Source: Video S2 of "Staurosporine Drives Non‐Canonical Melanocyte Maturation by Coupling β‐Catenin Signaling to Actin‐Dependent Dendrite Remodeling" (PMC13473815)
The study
The authors treat primary human epidermal melanocytes (HEMn-MP, from moderately pigmented neonatal foreskin) with staurosporine, a broad-spectrum kinase inhibitor, and examine viability, shape, movement, pigment-related activity and signalling. They also use melanoma cell lines and guinea pig skin, which are not filmed here.

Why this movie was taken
It is the treated member of a pair; Video S1 is the DMSO solvent control. One panel shows living HEMn-MP melanocytes in culture with 300 nM staurosporine, in greyscale transmitted light with no fluorescent marker. The red clock at top right runs from 0h00m to 0h45m. The methods give one image every 15 min for 24 h, but this file has about 23 distinct frames over 45 min, roughly one every 2 min, so the methods interval seems not to apply. The paper does not say whether 0h00m is the moment the drug was added. No scale bar is visible.

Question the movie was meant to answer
Do the shape and behaviour of melanocytes change during staurosporine treatment, and if so, how and when?

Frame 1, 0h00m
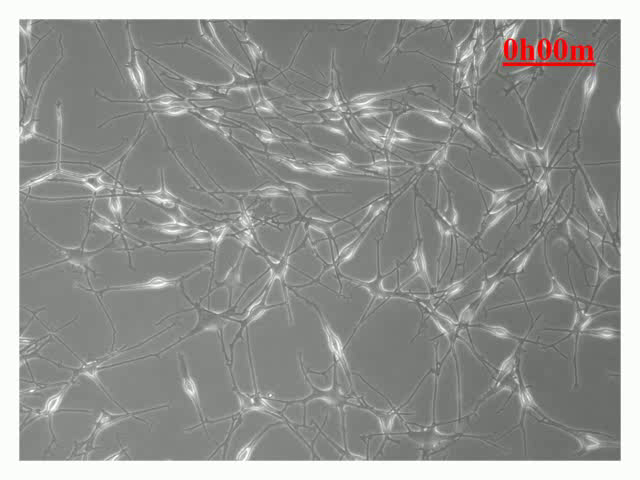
These are primary human melanocytes, neural crest-derived pigment cells that in skin extend dendrites among keratinocytes and deliver melanosomes to them. Microtubules probably stiffen these dendrites, while actin shapes the tips and branches. In mouse melanocytes, myosin Va on dynamic actin spreads melanosomes outward and microtubules mainly bring them back (PMC4131108). Actomyosin tension, driven through kinases such as ROCK and myosin light chain kinase, tends to pull processes in. PKC and PKA signalling also tune dendrite shape and pigmentation. Staurosporine blocks many kinases at once, so the culture tests whether dendrites grow, branch or collapse, and whether the cells survive, when that control is lost. No keratinocytes are described here, so any response is probably the melanocytes' own.

At clock zero the cells are already strongly dendritic. Most have narrow, phase-bright spindle bodies, and a few are broad and dim, with thin cytoplasm webbed between several dendrites. Their processes, many of them several body lengths long, run mostly straight and fairly smooth, with some side branches and twigs, and cross neighbours to form a mesh. Most cells look attached, without widespread rounding or blebbing, so there is no clear sign of mass death. The companion DMSO culture also starts with long, crossing processes, so dendrite length alone is not evidence of drug action. Any effect should show in how these dendrites and webs change.

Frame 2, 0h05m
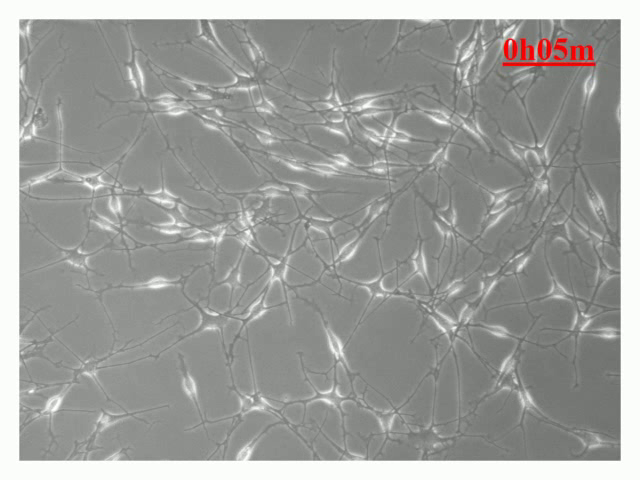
Some melanocytes begin to draw in their thin margins while their main dendrites stay put. A broad, dim, multipolar body near the bottom centre has gained bright, concave edges between its dendrites, as if the web of cytoplasm spanning them were pulling back toward the cell body. Real thinning of the web is a likely reading, since the upper edge has moved inward, but the whole field has also softened, so part of the new contrast may be focus. Loss of actin support or adhesion at the margin could cause such withdrawal, and so could a fall in cell volume: in HeLa cells staurosporine causes shrinkage within 2–5 min (PMC3430301).

The other bodies stay anchored, and long processes keep nearly the same routes, branch points and ends, so the dendrites are probably still bearing load. The broad cell at the bottom edge stays flat and dim, with a few tiny bright beads along its upper margin already present at the start. A granular body has appeared beside the cell at the left edge, perhaps a loosely attached cell or debris.

Processes several body lengths long are unlikely to have grown in minutes, so the arbor predates this recording. Widespread blebbing is still absent.

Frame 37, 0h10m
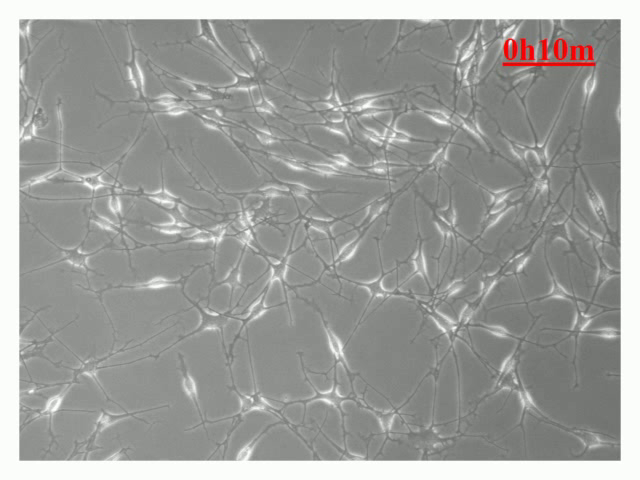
The melanocytes give no new information here, because the picture labelled 0h10m repeats the one from 0h05m: not only bodies and dendrites but also the granular body at the left edge are in exactly the same place. The perfect stillness of twigs and tips therefore says nothing about filopodial turnover, which in other dendritic cells is active on a scale of minutes, and is no evidence that kinase inhibition has damped it.

The concave margins on the broad cells and the flat, beaded cell at the bottom cannot be judged to have persisted or stopped changing over these five minutes either. What the cells did between 0h05m and 0h10m was not recorded, so the next picture has to be compared with 0h05m.

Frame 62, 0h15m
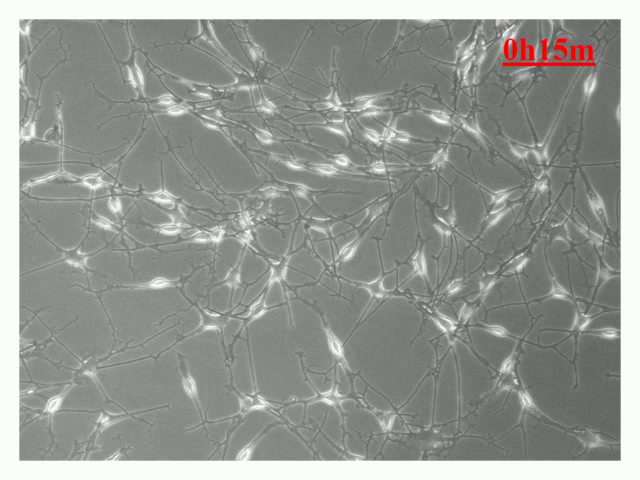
The melanocytes are starting to roughen their dendrites while keeping the main arbor. Processes that ran smooth and straight at 0h00m, such as the thin ones in the sparse left part of the field and a bundle at the lower right of the crowded cluster, now carry knobs, side twigs and slight bends. Sharper focus makes dendrites crisper across the field, but the first picture was just as crisp and showed fewer of these features, so focus alone does not account for them. Small actin-based protrusions along the shaft would fit the speed, and lowered contractility is one possible trigger; in human neural progenitors, inhibiting myosin II or ROCK stimulates neurite outgrowth (PMC8484915).

Many bodies in the crowded cluster now look like short ovals with bright, closed rims. This happens everywhere at once, so it is mostly focus, whereas the concave margins of the bottom-centre cell remain and are more likely to be a shape change. The granular body on the left has moved next to the upward branch of the three-way fork, which is still peaked. No widespread blebbing or detachment points to apoptosis.

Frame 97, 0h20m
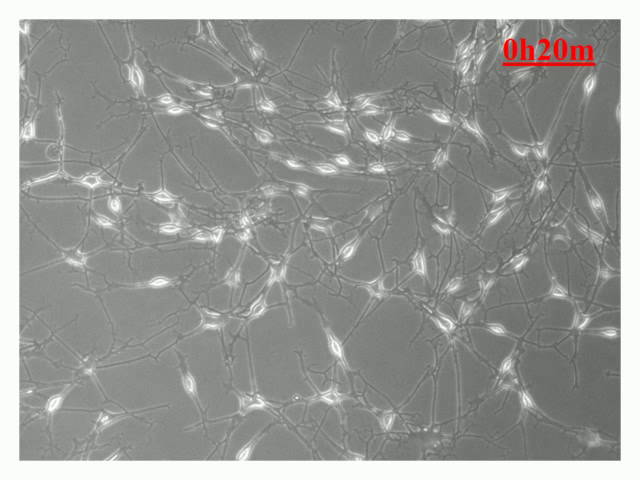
The melanocyte dendrites are beginning to lose straightness. In the left-hand three-way fork the limb toward the neighbouring cell body now curves downward, and the peak has begun to sink, where at 0h00m both limbs were straight. A long thin process farther down the left side, also straight at first, is now kinked around new knobs and twigs. Limbs held under tension should stay straight, so the sag suggests that pull or adhesion along this cell has changed; the granular body that has moved down against the upward branch could instead be pushing or loading it. Most other forks and long-process tips stay in place.

Closed, bright-rimmed oval bodies are much clearer now across the field, together with paler-looking dendrites. That uniform change fits refocusing better than synchronized rounding, which should progress unevenly from cell to cell. The sagging fork and kinked processes are local and appear in a focus similar to that of the first picture, so they are better evidence of remodelling.

The flat cell near the bottom still carries small bright beads along its upper margin, as it did at the start. They have not enlarged, and could be small blebs, vesicles or gaps between short processes. There is no sign of spreading apoptosis.

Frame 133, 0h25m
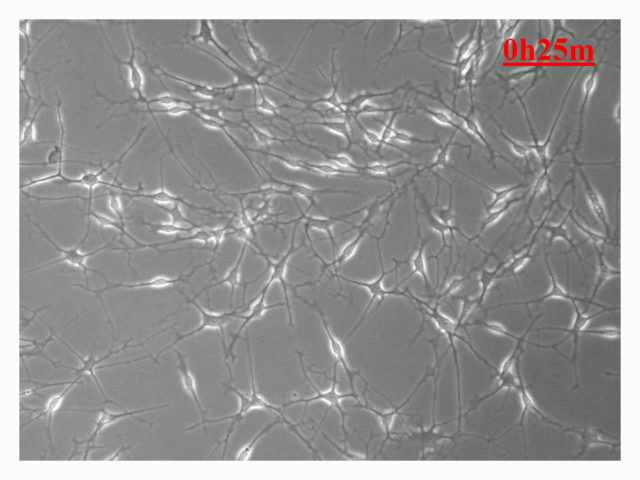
The melanocytes continue a local shape change under a large focus shift. In the left-hand fork the limb next to the neighbouring cell body has dropped into a shallow curve, the junction sits lower, and the upward branch now bends partway along. The granular body lies against that branch and has almost stopped moving. The bend could mean that the branch has lost tension or tip adhesion, or that this body pushed it; the movie reports no force.

The closed ovals of 0h20m disappear across the whole field at once, replaced by tapering bodies with grey interiors and bright flanks, so those ovals were a focus effect. That does not cancel the withdrawal of thin margins. Several broad, hazy bodies at the start, including the bottom-centre cell and one toward the right, are now compact stars with concave edges between dendrites, and the bottom-centre one already showed those edges at 0h05m in different focus. Cytoplasm between dendrites has therefore probably drawn in while the dendrites, perhaps held by microtubules, kept their reach.

The flat cell near the bottom still bears three rounded beads, slightly broader in this focus. Its neighbours stay attached and branched, and nothing suggests spreading apoptosis.

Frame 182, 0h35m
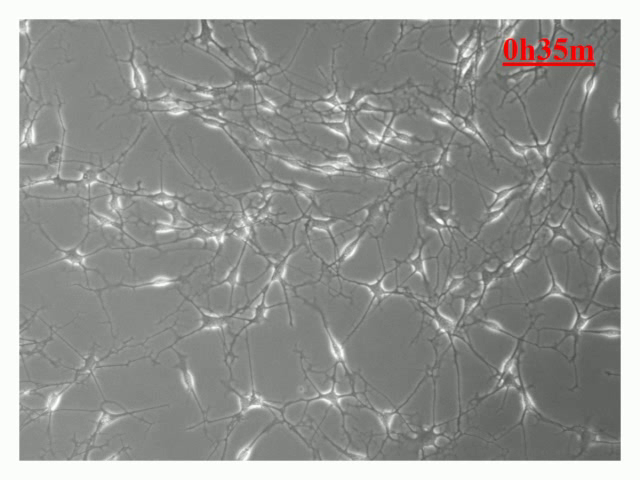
The melanocytes are remodelling cell by cell. In the left-hand fork the peak sinks further by 0h30m and is nearly flat by 0h35m, with short spikes now hanging from the slack limb, while the neighbouring cell body becomes rounder. Toward the lower centre-left, a body that was a tapered spindle until 0h25m shortens into a compact star by 0h35m, beside a broad body with a narrowing middle. These changes differ between neighbours and proceed over successive pictures, as real shape change should and focus change should not. They fit loss of support in the thin cell margin while the dendrites remain as struts.

Dendrites also look knobbier, with many short side twigs, and in the lower-right pair the upward process ends at the same reach but divides into jagged twigs. Focus has shifted back to a soft state like that at 0h05m, when these processes carried fewer twigs, so some have probably sprouted. Lower RhoA–ROCK tension could favour that, but it was not measured.

The beads on the flat cell near the bottom have been present throughout and are now enlarging into rounded lobes, which makes simple edge halos less likely; blebs, vacuoles or enclosed gaps remain possible. Most long dendrites neither retract nor lengthen, and nothing suggests spreading apoptosis.

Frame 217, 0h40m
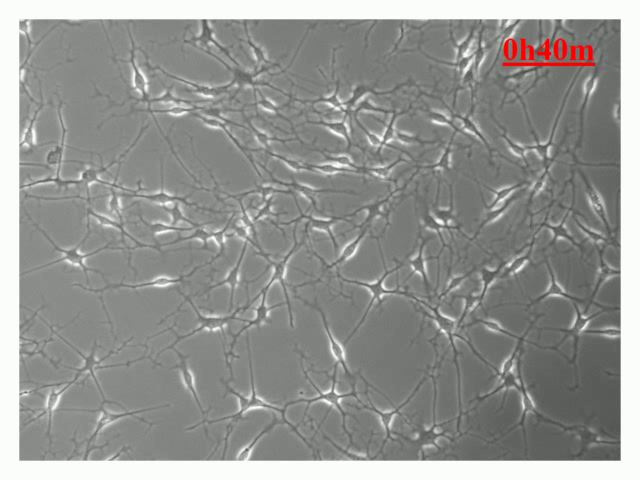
The melanocytes go on compacting their margins. The newly compacted cell toward the lower centre-left is now a small, dark star with short spikes between its bright concave edges, and the broad body beside it has a scalloped lower edge, as if its thin web were breaking up between fine attachments. The left-hand fork stays flat, with spikes along its lower side and a rounded neighbour. Withdrawal of thin cytoplasm between fixed attachment points would produce such concave, scalloped edges.

Focus returns to the state of 0h25m–0h30m, as a loose particle sharpening from a pale ring to a dark dot confirms, so crisper bodies across the field are not new. In the same focus, however, several dendrites are more twiggy and angular than at 0h25m. In the lower-right pair the twigs on the upward process look fainter but are still there, so this is neither retraction nor evidence against sprouting. The dark bodies probably reflect thicker cytoplasm, perhaps with some melanin, but cannot measure new pigment.

The bottom cell's lobes have grown by about half since 0h35m, and the largest has a grey centre, which favours rounded compartments such as blebs or vacuoles, or enclosed gaps, over edge halos. Other cells show nothing comparable, and there is no spreading collapse or detachment.

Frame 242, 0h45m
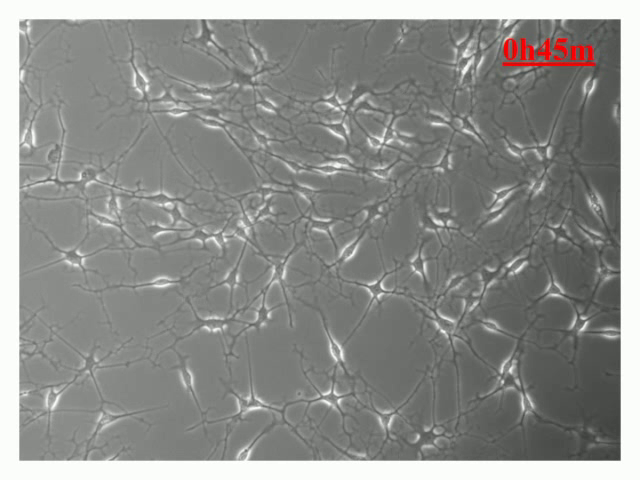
The melanocytes end the recording attached and long-branched but visibly remodelled. The broad body toward the lower centre-left has narrowed to a thin band with scalloped edges, and its neighbour is a dark, compact star where it was a smooth spindle through 0h20m. The left-hand fork is flat, its upward branch still bent. In the sparse left part of the field, long processes that began straight now zigzag between knobs and side twigs, and one thin process appears to end just short of the crossing it reached before, a small loss of contact. Cell bodies have barely moved, and most long dendrites keep their reach.

The field softens only slightly, and a loose particle remains a dark dot, so focus explains little of this final state. The bottom cell's lobes keep their size as rounded, grey-centred compartments; blebs, vacuoles or enclosed gaps remain possible, confined to this cell. The spindle-shaped cell at the far right contains bright granules, possibly vesicles or pigment organelles, but stays elongated and attached.

Over 45 minutes the melanocytes thin their margins and roughen their dendrites without mass detachment. Dendrites persisting while the web between them withdraws fits microtubule support with weakened cortical actin or adhesion, but neither was imaged.

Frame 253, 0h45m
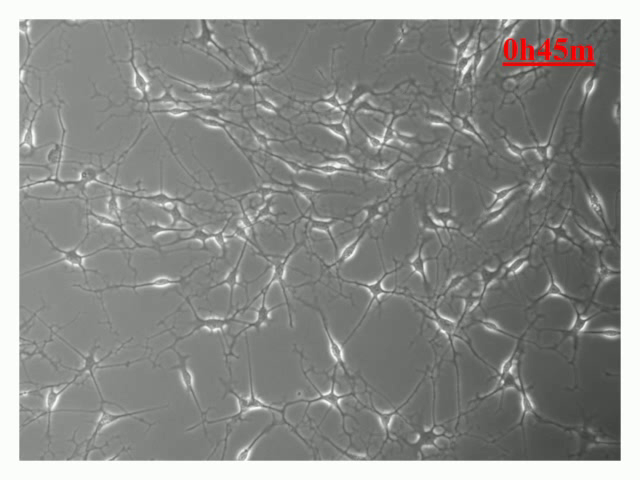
The melanocytes show no change here, because this is the same 0h45m picture held to the end of the movie. Somata, forks, fine twigs and long-process tips match throughout the mesh, including the star-shaped and spindle cells on the left. The bottom cell's rounded lobes match too, but a repeated view cannot show whether they are lasting vacuoles, blebs or enclosed gaps.

The cells have stayed attached and branched for 45 minutes, which does not show that they survive the drug. In HeLa cells given 1 µM staurosporine, a higher dose, cleaved caspase-3 first appeared after 3 h (PMC7485172), so later death would lie beyond this recording. The movie supports a remodelling state, in which thin margins compact and dendrites become kinked and twiggy while most keep their reach, probably on microtubules and remaining adhesions. It does not by itself show that staurosporine causes it.

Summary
Melanocyte shape reflects a balance: microtubules probably hold dendrites out, while actin, adhesion and kinase-driven actomyosin tension spread or pull in the cell margin. At 0h00m these cells already had long, branched, mostly straight dendrites, so the recording did not capture their initial growth.

Over 45 minutes the cells remodelled while staying attached. Thin cytoplasm between dendrites drew in: a broad bottom-centre body gained concave edges by 0h05m and was a compact star by 0h25m, and a smooth spindle toward the lower centre-left became a dark, compact star between 0h25m and 0h40m. Dendrites changed too. Several that began smooth and straight were knobbed or kinked by 0h15m–0h20m and twiggy by 0h35m. One left-hand fork sagged from 0h20m and was nearly flat by 0h35m. Focus shifts repeatedly altered the look of every cell, and the closed oval bodies at 0h15m–0h20m were mostly focus, but these local changes lasted through different focus states. The 0h10m picture repeats 0h05m and carries no information. I saw no mass detachment or widespread blebbing, so apoptosis was not visibly spreading, though later death remains possible.

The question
Largely answered for shape, only partly for cause. Shape changes: margins start compacting by 0h05m, dendrites roughen from 0h15m–0h20m, and both are clear by 0h35m–0h45m. Behaviour changes little: bodies barely migrate, and most long dendrites neither collapse nor clearly lengthen. Counts of dendrite branches rose only slightly and did not separate this movie from the DMSO movie, so the extent of branching is uncertain.

In the DMSO movie some cells also sharpen and grow short spikes, but a well-isolated four-armed cell keeps its broad web for 45 minutes and many processes stay straight. In the paper's longer staurosporine movie, smooth, straight cells become strongly twiggy within the first 15–45 minutes, and branched, attached cells are still seen at 24 h. Together these support a drug effect, though each is a single field and the addition time is unknown here. Reduced actomyosin tension is a plausible cause, but it was not measured.

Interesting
The left-hand fork, peaked until 0h15m, sinks by about half the width of the neighbouring cell body, its upward branch bends by 0h25m, and short spikes hang from the slack limb by 0h35m. The branch may have lost tension or adhesion; a granular body, present by 0h05m and lying against the branch from 0h15m–0h25m, may instead have pushed it. High confidence in the change, low in the cause. Laser-cut dendrites and measure recoil, with and without drug.

The bottom cell has tiny beads on its margin from the start; these enlarge from 0h30m, more than doubling in area between 0h25m and 0h40m, into rounded, grey-centred lobes. They could be blebs, vacuoles or gaps between short processes, and focus affects their apparent size. Moderate confidence in the growth, low in the identity. Membrane dye, confocal stacks and a caspase reporter would separate them.

Bodies compact while dendrites persist, so the cell margin may depend more on kinase-controlled actin or adhesion than the dendrites do. Cell shrinkage is an alternative, since staurosporine shrinks HeLa cells within 2–5 min (PMC3430301). Moderate confidence in the pattern, low in the mechanism. Image labelled actin, microtubules and paxillin at fixed focus with cell volume, comparing staurosporine, DMSO, and ROCK or PKC inhibitors.

